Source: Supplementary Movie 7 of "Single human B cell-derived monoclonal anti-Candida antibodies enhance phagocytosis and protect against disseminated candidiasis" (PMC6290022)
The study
The authors clone antibody genes from single B cells of people who had recovered from Candida infection, make recombinant human IgG1 antibodies, and test what they bind and whether they alter how macrophages deal with the fungus.

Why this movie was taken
It is the antibody-treated condition of a test on filamentous fungal cells; a separate movie shows the saline control. Live wild-type C. albicans were stained with FITC (green), then incubated at 37 °C for 45 min with AB120, an antibody against the hyphal cell wall protein Hyr1, and added to J774.1 mouse macrophages at about three fungal cells per macrophage. The macrophages carry LysoTracker Red, a dye for acidic compartments, shown in magenta. The grey background appears to be a transmitted-light image (not stated). Single panel, spinning disk confocal, 37 °C, one image per minute, first 60 min of the interaction; clock at top right. Scale bar 11 µm.

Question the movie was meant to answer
How do macrophages and AB120-treated filamentous C. albicans behave towards each other over the first hour?

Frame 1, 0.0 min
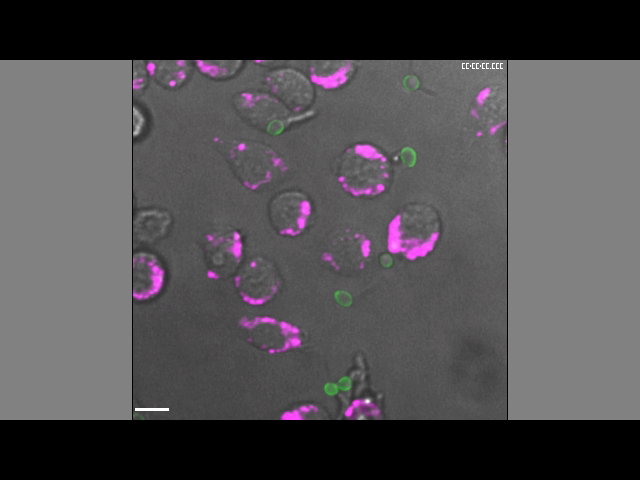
Two live partners meet here: J774.1 macrophages, which engulf and digest microbes, and Candida albicans that has begun to form filaments. FITC outlines the rounded mother cells, while the germ tube beside the upper pair of macrophages, and fainter filaments on other fungi, are almost unlabelled. Wall built at a growing tip after staining would carry little dye, so the FITC probably marks the original yeast body and under-reports the hypha.

Hyr1 belongs to the hyphal wall, so AB120 should coat mainly these poorly visible filaments. Human IgG1 can engage mouse Fcγ receptors, which in other systems drive actin-based engulfment; the phagosome then fuses with acidic lysosomes. The experiment probes how macrophages find, bind and take up opsonised filaments, and whether fungal growth outpaces them. Any effect of AB120 itself can be judged only against the saline movie.

At the start, the macrophages are mostly rounded, with a few elongated, and their LysoTracker-positive compartments lie in clusters around the cell margins, often on one side. Most fungi lie free or close to a macrophage. The one with the clear germ tube overlaps a macrophage edge, so it may be attached or already partly engulfed. No FITC-stained body is ringed by LysoTracker, so there is no sign yet of an acidified phagosome.

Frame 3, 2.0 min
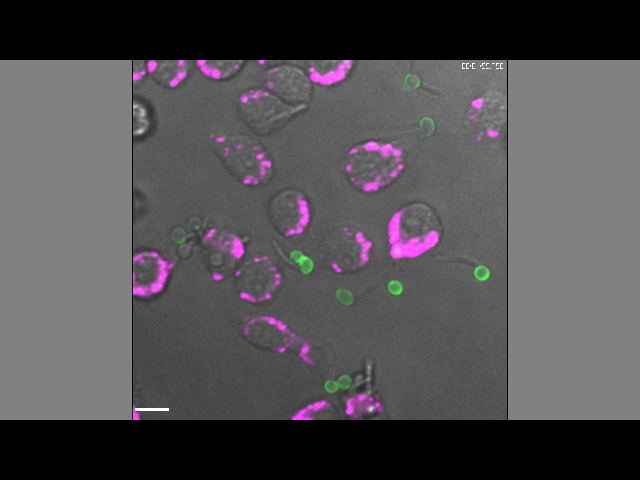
The fungi are still settling and being carried about, while the macrophages are already responding. The clearest response is in the elongated macrophage above the lower fungal pair: over two minutes its blunt end has become a narrow protrusion carrying LysoTracker-positive compartments toward a faint filament that seems to run up from that pair. It is probably actin-driven, perhaps after touching the filament, since FITC-stained mother cells are still well away. Whether AB120–Fcγ receptor binding triggers it cannot be told here.

More fungi have come into the focal plane, including a clump whose filaments now reach a macrophage on the left. Others slide away from macrophages within a minute, too fast for growth, so proximity is not yet firm binding.

Beside the upper pair of macrophages, the stained mother cell disappeared while the germ tube stayed put. The tube may be held, with its yeast body moved out of focus, or the two may have been separate fungi. No stained fungus has a LysoTracker ring.

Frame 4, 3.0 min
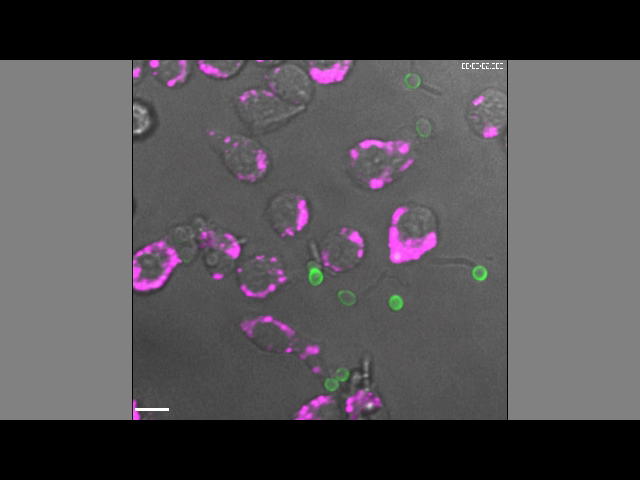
Several macrophages are now changing shape toward fungi, which suggests they have begun to respond to them locally. The elongated macrophage pushes its protrusion on, and LysoTracker-positive compartments travel into it, the leading one now almost at the lower fungal pair. This supports the idea that it is following their faint filament. The macrophage at far left, rounded a minute ago, has stretched until it meets the fungal clump, which now lies between two macrophages. Below the upper-right fungus, another has drawn out a blunt corner toward it.

Actin-driven spreading probably produces these shapes, through filament contact, Fcγ receptors binding AB120 or soluble fungal cues. Yet a macrophage higher up extends its tail with no fungus visible there, so some of this may be ordinary motility.

The central pair has swung several micrometres, bringing its filament beside a macrophage, by drift or pulling rather than growth. The clump's weaker FITC is probably defocus. No fungus has a LysoTracker ring.

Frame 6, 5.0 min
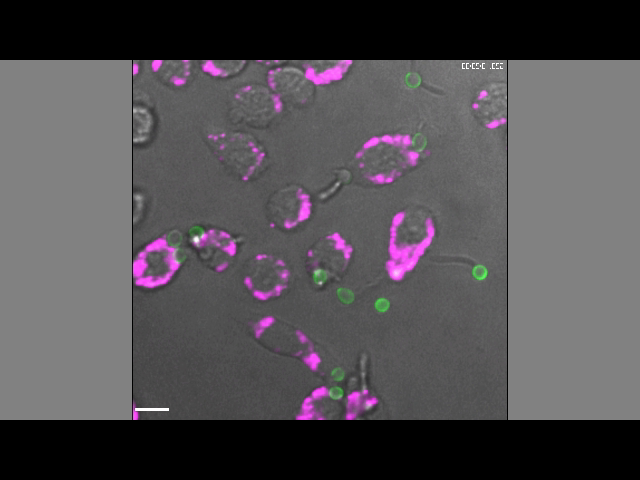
Contact is now turning into probable uptake. The central macrophage has moved onto the neighbouring FITC-stained yeast body: they abut at 4 min, and by 5 min the body lies within the cell's outline. Engulfment is likely, although one cell lying over the other would look similar. Most of its LysoTracker-positive compartments remain on the far side and none ring the fungus, as expected if any phagosome is too new to have acidified.

Other macrophages engage different parts of the fungus. The upper-right one meets a yeast body end-on, with acidic compartments massed nearby. The heavily LysoTracker-loaded one has sharpened into a point that reaches the oval fungus's faint filament, consistent with filament-directed attachment, though AB120's role is untested here. The lower elongated macrophage has brought its rear forward while its front barely advanced; one yeast of that fungal pair now touches the macrophage below.

The germ tube on the upper pair of macrophages lies along the cell margin at 4 min and can no longer be made out at 5 min. It is not seen drifting off, so it may have detached, left focus or been covered by the cell.

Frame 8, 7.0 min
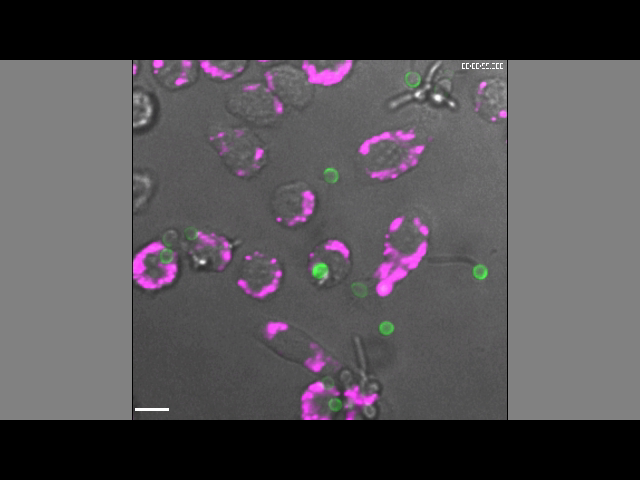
Uptake is now progressing at several contacts. The central macrophage holds its FITC-stained yeast body deeper inside its outline, and the two shift together, which strengthens the case for engulfment. Its LysoTracker-positive compartments have gathered into a crescent on the opposite side and none ring the fungus, so acidification is not yet evident. At far left and at the bottom, yeast bodies that sat at macrophage edges now lie within the cell outlines, probably the same process.

The heavily loaded macrophage has pushed a lobe packed with acidic compartments toward the oval fungus, which has also moved nearer, roughly halving the gap. Their connecting filament bent, then showed as a short link, suggesting that the macrophage is reeling in or enclosing it, although drift may contribute. The round yeast nearby drifted away instead.

A large cluster of branched hyphae drops into focus at 6 min, a few micrometres beyond the upper-right macrophage. That cell no longer shows the yeast body it had met, which detached or left focus, so its first contact may not have been firm.

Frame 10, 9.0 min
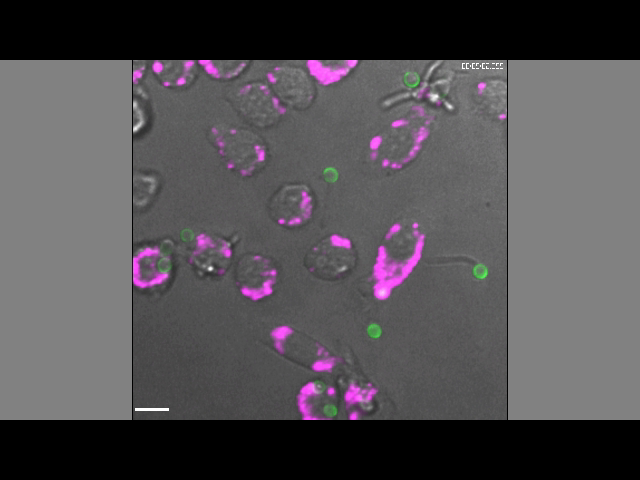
The central macrophage's fungus looks more convincingly internalised. A refractile rod, probably its hypha, lies inside the cell, while the yeast body's FITC dims at 8 min and is gone at 9 min, leaving a faint yeast-sized outline. FITC dims in acid, so the phagosome may be acidifying; free fungi keep their label, which argues against general bleaching. There is still no LysoTracker ring, and a shift out of the focal plane would also remove the signal. Label has weakened in the far-left cell's yeasts and in one of the bottom cell's two, while the other is unchanged.

The upper-right macrophage has migrated roughly 6 µm to the branched filament cluster, its leading edge reaching the hyphae after 8 min. LysoTracker-positive spots now lie among them, suggesting acidic compartments are arriving at the contact. This fits pursuit of filaments, though a chemical cue or chance could guide it.

The heavily loaded macrophage's lobe has merged into a broad, tapering body, while another fungus stays tethered to its flank by a long filament. The oval fungus's FITC vanishes between 7 and 8 min, but a yeast-sized outline remains where it lay, now against the lobe. It has probably been captured, as the reeling-in suggested.

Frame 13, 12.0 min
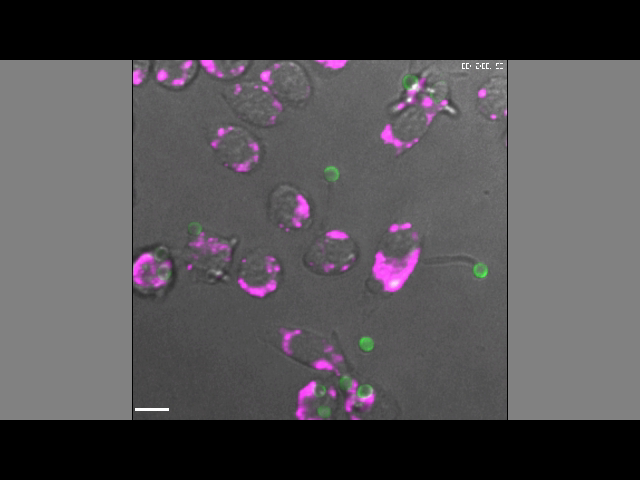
The upper-right macrophage has turned its contact with the branched hyphae into spreading over them. Its body is drawn up against the cluster, acidic compartments among the hyphae are larger and brighter, less of one hypha protrudes, and a LysoTracker-rich tail remains behind. Early engulfment is likely, with lysosomes delivered to the contact, though a cluster this large may resist complete enclosure.

Inside the far-left macrophage, yeast bodies have faded to faint outlines beside dense LysoTracker, while most free fungi stay bright. This again fits acid quenching of FITC, but defocus is not excluded. At the bottom, FITC-stained bodies came into focus from 10 min, one partly bordered by LysoTracker; overlap and true enclosure cannot be separated.

The heavily loaded macrophage has pooled its acidic compartments at one end, beside the rounded, LysoTracker-free outline that took the oval fungus's place. It stays fixed to the cell, so it is probably that yeast body held at the margin, although a membrane bleb would look similar. The tethered fungus has not moved closer, so its filament is held without visible reeling-in. Another stationary yeast's filament now appears to reach the central macrophage near its LysoTracker cap.

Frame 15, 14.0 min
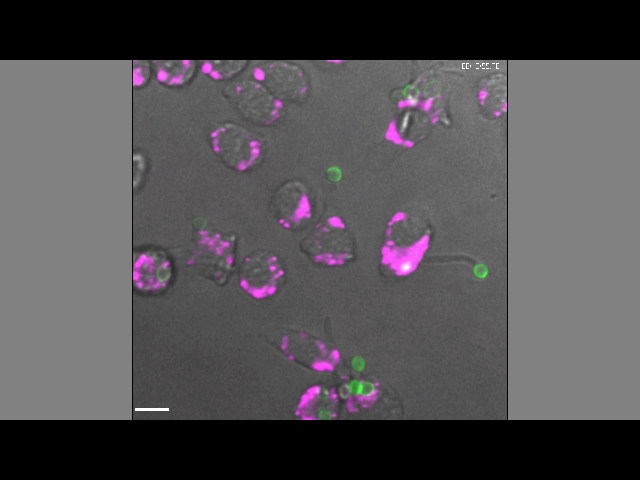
The upper-right macrophage has gone from spreading over the branched hyphae to probably internalising part of them. After 13 min, a refractile hyphal segment that had lain among the external filaments appears within the cell outline, flanked by LysoTracker-positive compartments, and the cluster's yeast body sits closer to the cell. This fits actin-driven pulling or folding of hyphae into a phagosome, although the segment could lie above the cell; another branch still protrudes.

The heavily loaded macrophage has shifted toward its tethered yeast, whose position is unchanged, and carries the LysoTracker-free round outline along at its trailing margin, partly overlapped by acidic compartments. That supports a firmly held yeast body. The filament on the other side now meets the edge of the pooled acidic compartments, so the cell may be advancing along it rather than hauling it in.

Below, a yeast travelled about 7 µm toward the bottom macrophages while other free yeasts barely moved. Pulling by an attached filament is possible, but local drift remains an alternative. A filament beside the elongated macrophage has swung outward and remains uncovered.

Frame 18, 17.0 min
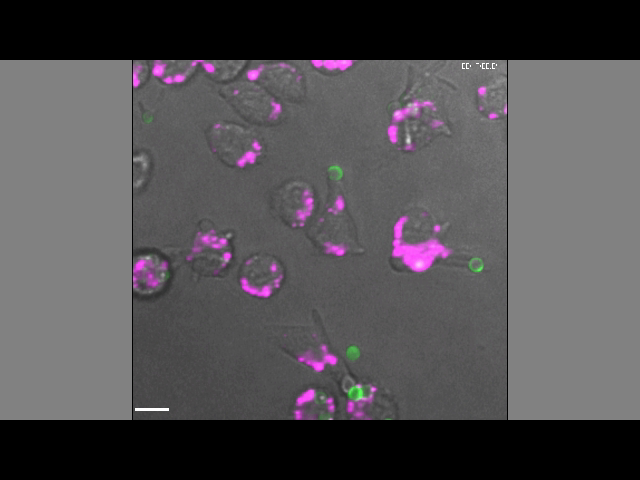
Two macrophages are now advancing along filaments toward yeast bodies that stay largely in place. The central macrophage has drawn itself into a cone whose tip reaches its stationary yeast by 17 min, and the LysoTracker-positive cap has moved about 6 µm up into it. The heavily loaded macrophage has pushed a pointed lobe full of acidic compartments along its tethered filament, roughly halving the gap. Its yeast shifted only about 2–3 µm, mostly in the last minute, so some pulling may now add to the crawling. Actin-driven spreading along a bound filament, with lysosomes following behind, is the likely mechanism; Fcγ receptors engaging AB120 could drive it, but this is untested here.

Both cells already held other fungus, and from 15–16 min a refractile tip pokes out of each. These are probably hyphae of the earlier captures, too long for the cell as it changes shape.

The upper-right macrophage keeps its refractile segment, which turns with the cell and so supports internalisation. The cluster's yeast bodies have lost nearly all FITC, through acidification or defocus, while branches still protrude. A yeast on the left macrophage's margin faded similarly, leaving a round outline without a clear LysoTracker ring.

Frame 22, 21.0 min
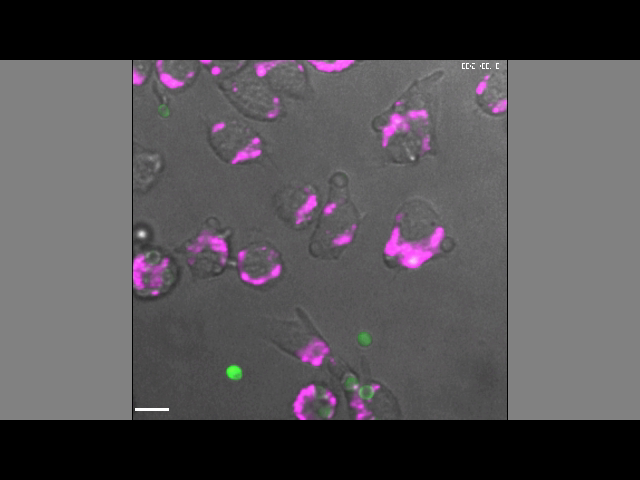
The heavily loaded macrophage has switched from crawling along its filament to drawing the fungus in. At 18 min its lobe continues as a thin, clear sheath around the tethered yeast; the sheath then shortens, and the yeast, which has moved about 11 µm in four minutes, now sits at the cell margin. Actin-driven membrane retraction, or folding of the bound hypha, is the likely force.

Both filament-bound yeasts have lost their FITC but kept their outlines: this one between 17 and 18 min, as the sheath appeared, the central macrophage's over about three minutes. Each may lie in a membrane sleeve that is acidifying, yet neither has a LysoTracker ring. Near the bottom, an outline lacking FITC gained it by 21 min, so focus can mimic quenching; my earlier acidification readings need that caution.

The central macrophage's protruding refractile tip swung around and faded as a round outline appeared at the opposite margin, probably the first fungus it took in, spanning the cell. The elongated macrophage's acidic compartments have gathered around a dark centre, perhaps a phagosome.

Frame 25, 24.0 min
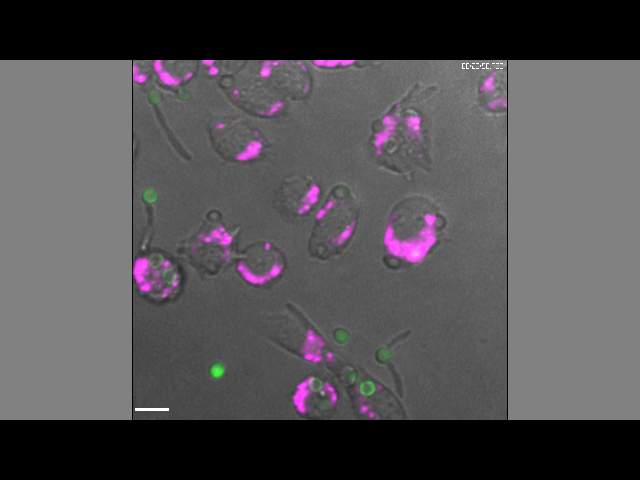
The central macrophage has finished reeling in its filament-bound yeast. The neck that held the yeast has shortened by about 4 µm and merged into a compact oval body, with the yeast at one pole and another round outline at the other. Actin-driven retraction probably powers this. The yeast's FITC returned at 22 min and then dimmed again, so my acidifying-sleeve reading for it was probably wrong; focus explains the loss better.

The heavily loaded macrophage has rounded up with its yeast pressed against its flank, still bulging and without a LysoTracker ring. The upper-right macrophage now shows two round outlines within its body among acidic compartments, consistent with further uptake of the cluster.

At far left, a yeast has swung about 10 µm outward on a filament whose end stays at the macrophage. That is too fast for growth, so the fungus is probably pivoting into focus while anchored by its hypha. The elongated macrophage's dark centre has filled in, weakening the phagosome suggestion.

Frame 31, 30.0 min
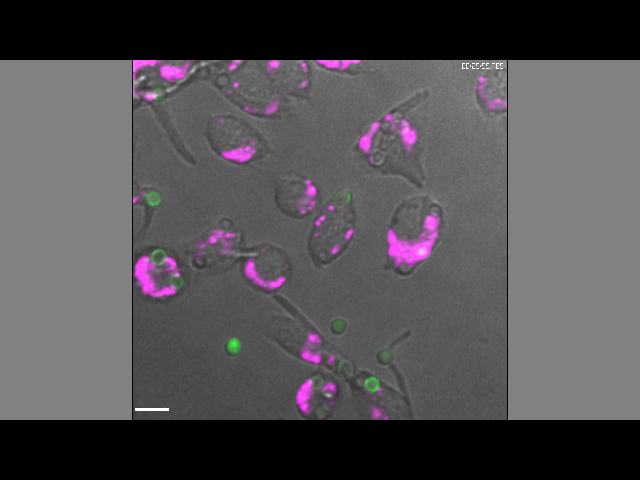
The macrophages are now mostly holding and rearranging fungus they already caught, while two new contacts form at the left. At upper left, LysoTracker-positive compartments have moved around a yeast body as a macrophage covers it; its long filament still projects beyond the cell, so enclosure looks partial. Just below, another cell's acidic compartments arrive beside the yeast that had pivoted outward, and its filament no longer clearly reaches the first macrophage.

The heavily loaded macrophage has narrowed, with a round outline still bulging at each end, the lower one bordered by acidic compartments. The upper-right cell has a long rear point, but its hypha still protrudes. The central macrophage's acidic compartments have scattered into small spots, with no ring around either pole's fungus.

FITC has returned clearly on the far-left macrophage's internal yeasts and flickers on the central one. I therefore withdraw acid quenching as the favoured reading there; focus is likelier. The hypha beside the elongated macrophage advanced about 5 µm, probably sliding as well as growing.

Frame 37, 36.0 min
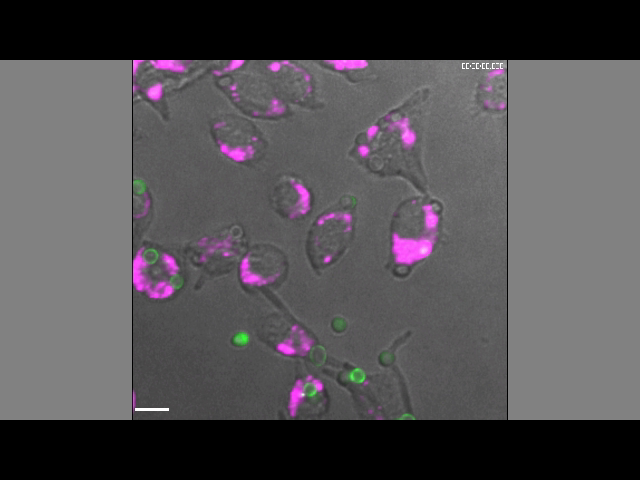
The macrophages are hauling hyphae and their yeast bodies along, while lone yeasts nearby stay put. At upper left, the exposed filament shortens after 32 min, its tip moving about 16 µm toward the macrophage as a LysoTracker-rich mass lies at its base. Progressive engulfment or folding would explain this, although tilting out of focus could contribute. In the lower pair, the oval FITC-stained body moves about 8 µm as the elongated macrophage shortens and draws back in the same direction; the gap between them narrows only slightly, so the fungus is probably being dragged with the cell. The hypha's far end slides up to a rounded macrophage.

That rounded macrophage also shares a refractile rod, probably a hypha, with its other neighbour. The two cells now abut, so the rod's bare middle is gone, and its end shows only faintly across the rounded cell. Acidic compartments have extended along the contact, consistent with lysosome delivery there.

FITC remains clear on yeasts at far left and in the bottom macrophage despite neighbouring LysoTracker, so strong acidification around them is not evident. The heavily loaded macrophage's two round outlines still bulge from its ends.

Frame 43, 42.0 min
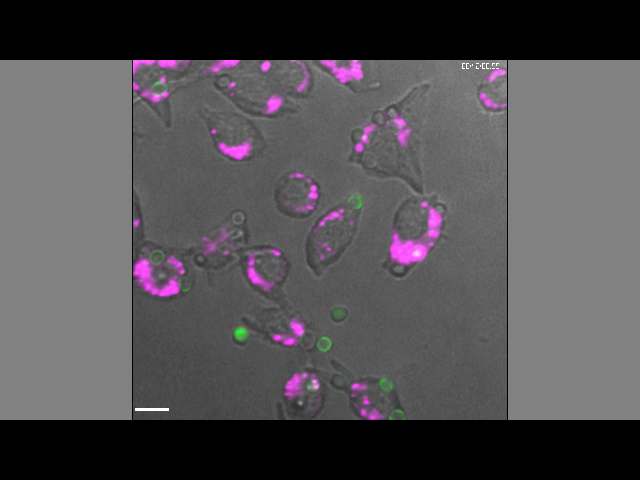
The macrophages are now compacting filamentous fungus into or against themselves, fastest at the lower right. There, the yeast body with the outstretched hypha moves about 9 µm, mostly after 40 min; its filament swings over at 41 min and is almost gone from view by 42 min, leaving the yeast within a rounder cell outline with clearer LysoTracker compartments. Pulling and folding of the hypha by actin-driven engulfment is likely, though a focus change could hide the filament.

The rounded and elongated macrophages, still joined by a hypha, draw closer as the exposed stretch shortens and the rounded cell tapers along it. On its other side, the refractile rod crosses the rounded cell sharply from 38 to 41 min, then lies along its upper edge at 42 min, so it may be slipping out or may only have overlapped the cell. The elongated cell also extends a process toward the bright free yeast without capturing it.

In the bottom macrophage, the FITC ring breaks up where LysoTracker now overlaps it, perhaps an acidifying phagosome. The upper-left macrophage shows a FITC-ringed yeast cupped by acidic compartments, consistent with continued uptake.

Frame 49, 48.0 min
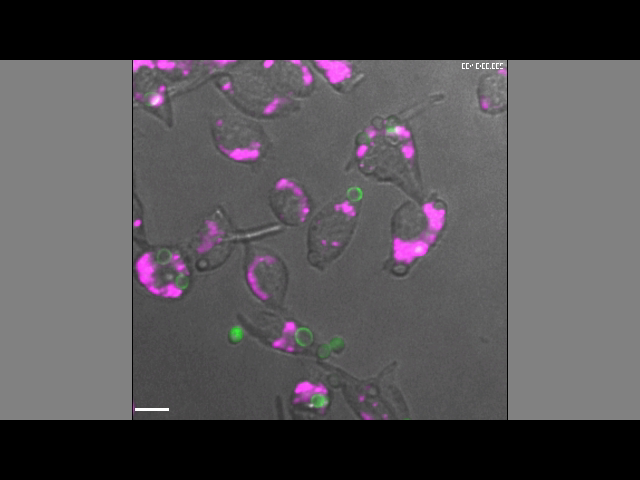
The macrophages are still moving captured fungus, but containment remains incomplete and some hyphae are re-exposed. The upper-right macrophage withdraws its long outer point by 10 µm or more after 45 min, leaving a bare hypha projecting where the point had been. That point was therefore probably membrane spread along the hypha, which slipped back without enclosing it. Within the same cell, a FITC-stained yeast comes into view against bright LysoTracker, though not ringed by it.

The refractile rod that had crossed the rounded macrophage leaves that cell's outline by 43–44 min and projects bare from the left macrophage, with about 15 µm exposed by 48 min. The rounded cell therefore released it or never enclosed it. This is too fast for tip growth, so turning or sliding is likelier. Another macrophage elongates and meets its tip.

The central macrophage gathers its acidic compartments beneath its FITC-stained yeast, suggesting polarised lysosome traffic, though no ring forms. In the elongated macrophage, the adjoining yeast body is now FITC-ringed within its tapered end; a second free yeast moves in beside it, by drift or filament pulling.

A clear FITC ring in the bottom macrophage weakens my acidifying-phagosome suggestion. At upper left, LysoTracker now overlaps the FITC-labelled yeast, a better candidate unless the two are merely superimposed.

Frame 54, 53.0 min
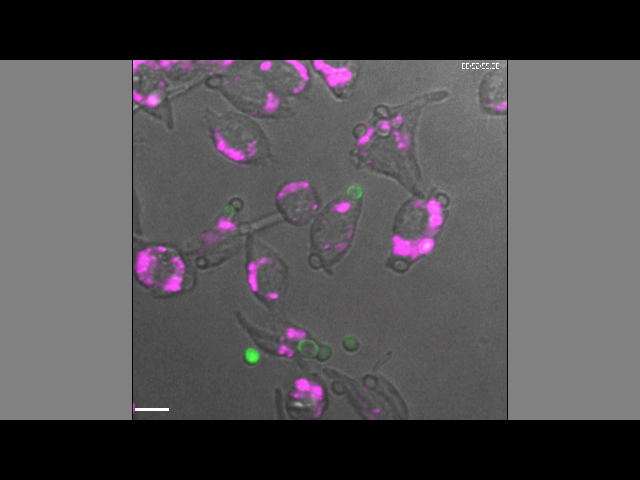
The macrophages keep working along hyphae that remain only partly enclosed. The upper-right macrophage spreads back along its protruding hypha, mostly after 51 min, until its tapering margin runs into the filament. The slip I described was therefore reversible, not an abandoned contact. Renewed actin-driven protrusion is likely, while its acidic compartments appear smaller and dimmer.

The two macrophages on the re-exposed hypha still hold opposite ends. The exposed stretch shortens by several micrometres, and the left cell's diffuse LysoTracker signal condenses into a compact mass near the hyphal entry, suggesting polarised lysosome traffic. A round fungal outline also emerges at that cell's pole.

The bottom macrophage's FITC-stained yeast disappears between 51 and 52 min as a refractile rod appears inside, probably a hypha brought into focus by rotation. FITC also fades from the far-left cell's yeasts; quenching and defocus remain inseparable. Beside the elongated macrophage, one yeast stays at its tip, its partner moves away, and the bright free yeast drifts past uncaptured.

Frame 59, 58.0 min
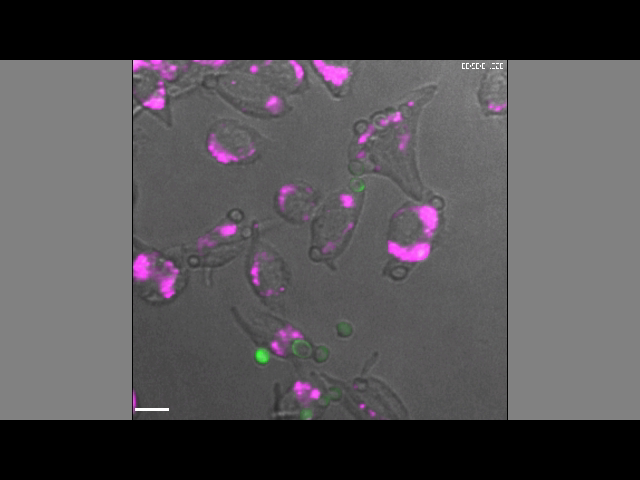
Near the hour, macrophages are still advancing over hyphae and bringing acidic compartments to them. The upper-right macrophage turns its blunt, bare filament into a continuous membrane cone, mostly after 56 min, with a LysoTracker spot moving into its base. This suggests that actin-driven spreading is now covering the hypha, though its tip may remain exposed.

On the hypha shared at the left, the filament fades, probably by tilting out of focus. The macrophage below, whose narrow process already touched the hypha near its entry point at 53 min, pushes that process past the junction by 57 min, and a LysoTracker spot reaches its tip at 58 min.

The elongated macrophage spreads its acidic compartments into smaller spots beside its FITC-ringed yeast, still without enclosing it in a ring. The bright free yeast, which I described as drifting past, now touches this cell's flank, while another wanders off.

FITC reappears in the bottom macrophage from 55 min while its refractile rod is still partly visible, so the label had not been destroyed; rotation or focus is likelier than lasting quenching. The heavily loaded cell's yeasts still bulge, so killing or digestion is not shown.

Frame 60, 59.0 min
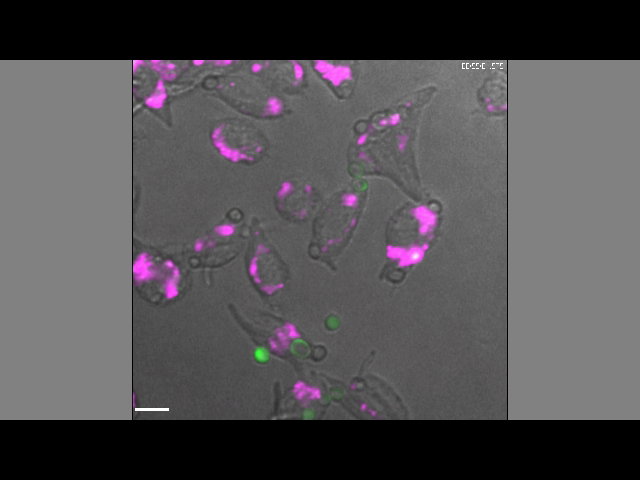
At the end of the hour, the macrophages are mostly maintaining their grip on the fungus, with no new uptake. The macrophage below the left shared hypha broadens its thin process into a taper. Acidic compartments stream into its base, but the small LysoTracker spot drops back from the tip, so lysosome delivery to that contact is tentative. The upper-right macrophage keeps its membrane cone over the hypha.

Beside the elongated macrophage, the outer yeast loses its FITC within a minute while its outline stays sharp outside the cell, which fits focus or rotation better than acid quenching. The bright yeast stays at this cell's flank, and another free yeast moves about 4–5 µm closer, probably by drift.

The heavily loaded macrophage's acidic compartments brighten toward its lower yeast, which still bulges out without a LysoTracker ring. This movie therefore shows sustained capture and partial engulfment, not clear phagosome maturation or killing; AB120's contribution needs the saline comparison.

